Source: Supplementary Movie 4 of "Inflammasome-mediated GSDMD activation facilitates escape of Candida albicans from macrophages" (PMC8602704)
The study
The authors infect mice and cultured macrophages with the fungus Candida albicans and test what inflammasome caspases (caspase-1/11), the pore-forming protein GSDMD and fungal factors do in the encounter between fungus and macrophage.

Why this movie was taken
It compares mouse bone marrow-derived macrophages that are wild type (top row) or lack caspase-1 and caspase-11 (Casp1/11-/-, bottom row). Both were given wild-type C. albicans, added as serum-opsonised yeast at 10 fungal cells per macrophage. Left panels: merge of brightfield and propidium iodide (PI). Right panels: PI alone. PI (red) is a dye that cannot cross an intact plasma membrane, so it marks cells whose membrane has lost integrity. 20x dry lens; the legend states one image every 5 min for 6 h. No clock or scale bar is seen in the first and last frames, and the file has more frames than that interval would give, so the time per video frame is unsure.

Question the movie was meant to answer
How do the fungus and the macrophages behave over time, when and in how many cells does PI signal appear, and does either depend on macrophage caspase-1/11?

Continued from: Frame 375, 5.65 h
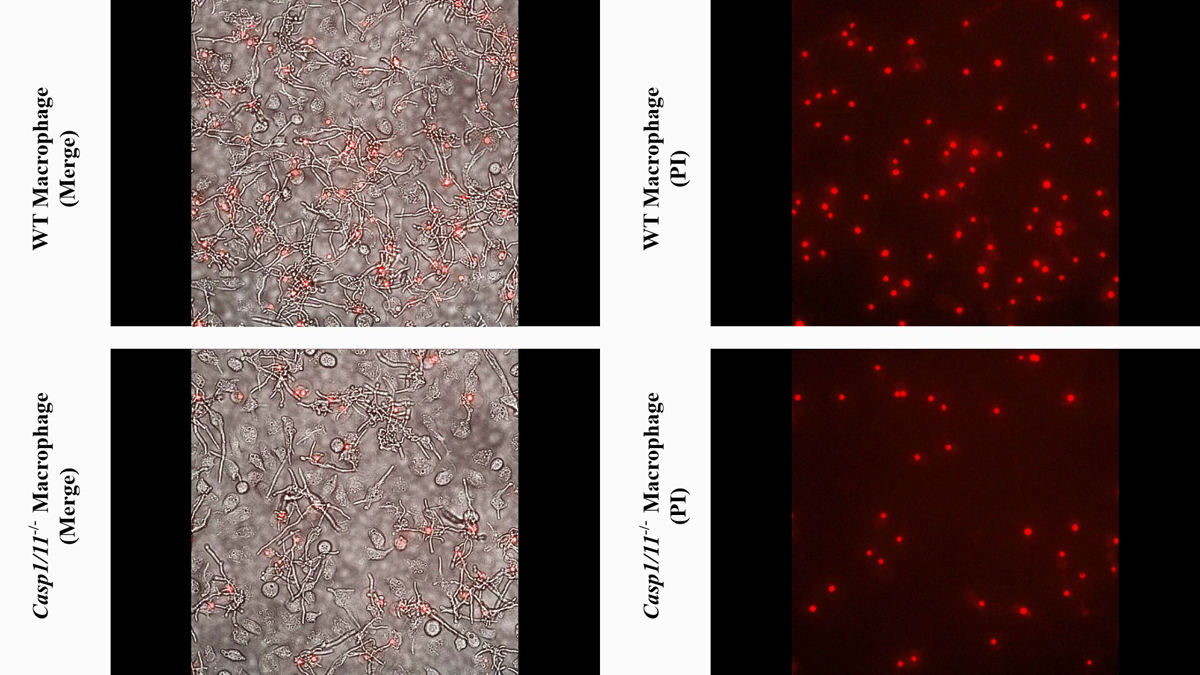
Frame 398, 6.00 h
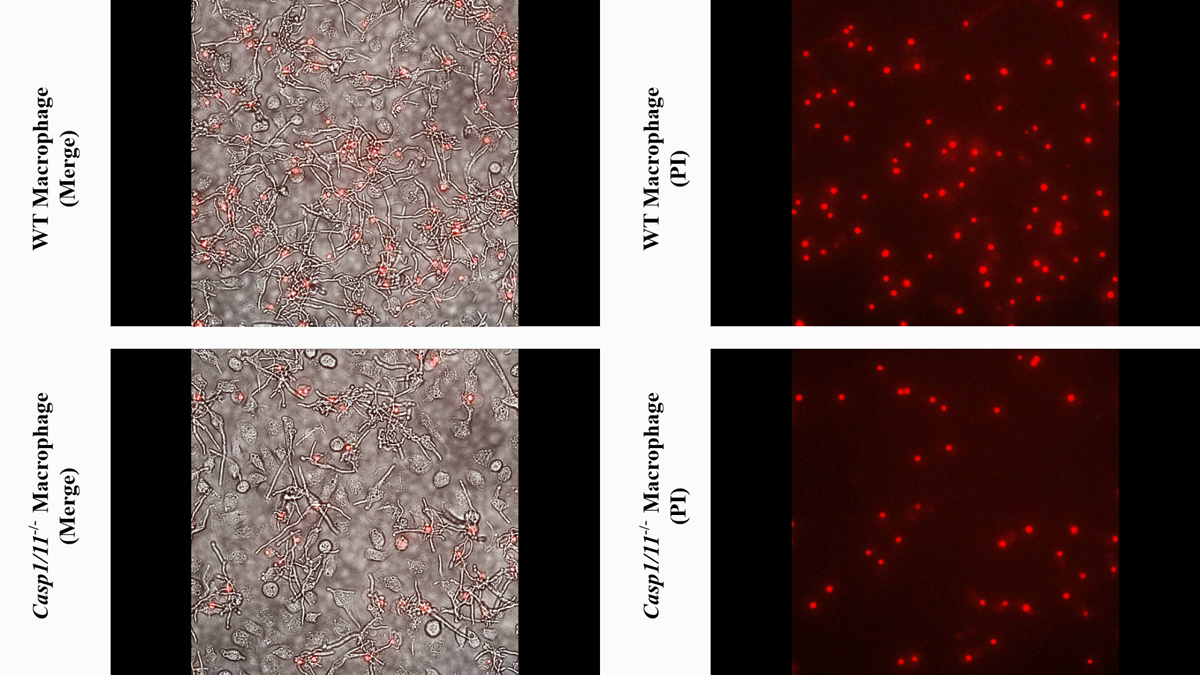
Caspase-independent failure continues to the end: Casp1/11-/- macrophages gain about five or six PI-positive sites, reaching about 40, while wild type gains only a few, ending near 90. The rounded knockout macrophage already positive in its merge now has a bright matching PI spot. Other new sites lie in or near lower hyphal groups, where hyphal stretching, candidalysin or another death pathway could breach membranes. Much of this rise is the PI panel catching up with its merge.

In wild type, the diffuse glow in the upper layer has condensed into a spot, so that cell was leaking. The glow near the central hyphae stays irregular and may be released nucleic acid. A touching pair of knockout nuclei has turned, probably pushed by hyphae.

Overall, caspase-1/11 speeds membrane failure and roughly doubles its final extent in these fields, but is not essential for it. *Candida* filaments in both hosts, with a more continuous network among wild-type cells. PI alone cannot show that GSDMD formed the pores.

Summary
Macrophages gather opsonised *Candida* yeast, the fungus filaments among them, and macrophages then lose membrane integrity one cell at a time. At 0.00 h yeast lie scattered, some already with short germ tubes in both layers, and nearly all macrophages exclude PI. By 1.56 h most visible yeast sit with macrophages of both genotypes and germ tubes are plain. Wild-type PI-positive sites rise to 23 after a burst at 1.24-1.45 h, against about five in Casp1/11-/-. Wild type reaches the high forties by 3.04 h, the high sixties by 4.35 h, the high seventies after another burst by 4.76 h, and nearly 90 by 6.00 h. Casp1/11-/- leakage picks up from about 1.85 h, mostly beside filaments, reaching about 20 sites, then the low thirties, then about 40.

From other work, candidalysin activates NLRP3 and caspase-1 through potassium efflux and also lyses macrophages independently of the inflammasome [PMC6189146]. Caspase-1 cleaves GSDMD into pores, which probably explains much of the early wild-type leakage. Direct hyphal damage, candidalysin or another death pathway probably breaches the knockout cells and adds to late wild-type loss.

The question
Partly answered. Membrane failure is earlier and more frequent with caspase-1/11: over fourfold more sites at 1.56 h and a little over twofold at 6.00 h, although the absolute difference widens overall. The caspases are not essential, because knockout positives accumulate through 3.04, 4.35 and 6.00 h. Filamentation does not need them either, since *Candida* filaments in both layers. The wild-type hyphal network ends more continuous, but its cause is unresolved. In the study's companion movies, Gsdmd-/- macrophages (57 wild-type against 27 knockout PI sites midway, 69 against 42 at the end) and macrophages in 30 mM KCl (54 untreated against 21 midway, 94 against 51 at the end) show the same reduced but not abolished leakage. This fits a route through potassium efflux and GSDMD without proving it here.

One field per genotype and no cell totals limit precise ratios. The first image is held for about half an hour of label time, so at the stated 5-min interval early events come roughly 0.4-0.5 h sooner than labelled; the burst falls at about 50-65 min of imaging. The knockout PI panel runs about three or four images behind its merge, which slightly inflates the gap until the end. PI shows neither which pore formed nor whether GSDMD was involved.

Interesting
1. By 3.81 h hyphae spread more continuously among wild-type macrophages, and at 6.00 h the contrast is obvious. Macrophage lysis may free hyphae, or intact knockout cells may restrain them. The difference is clear in these fields; its cause is uncertain. Test by measuring hyphal length and escape per macrophage at matched fungal load, with Gsdmd-/- cells and re-expressed caspases.

2. Many knockout macrophages stay spread and PI-negative beside dense hyphae, while others fail. Susceptibility may depend on internal hyphae, fungal load or membrane repair. I am confident of the variation, not its source. Track single cells with inside/outside fungal staining, using candidalysin-deficient *Candida* and ESCRT inhibition.

3. Permeable nuclei shift, and a touching knockout pair turns, while neighbours hold position. Growing hyphae may push dying cells, so mechanical load could also help rupture them. The movement is clear; the force is a guess. Image labelled hyphae and nuclei in three dimensions, and arrest hyphal growth after PI entry.

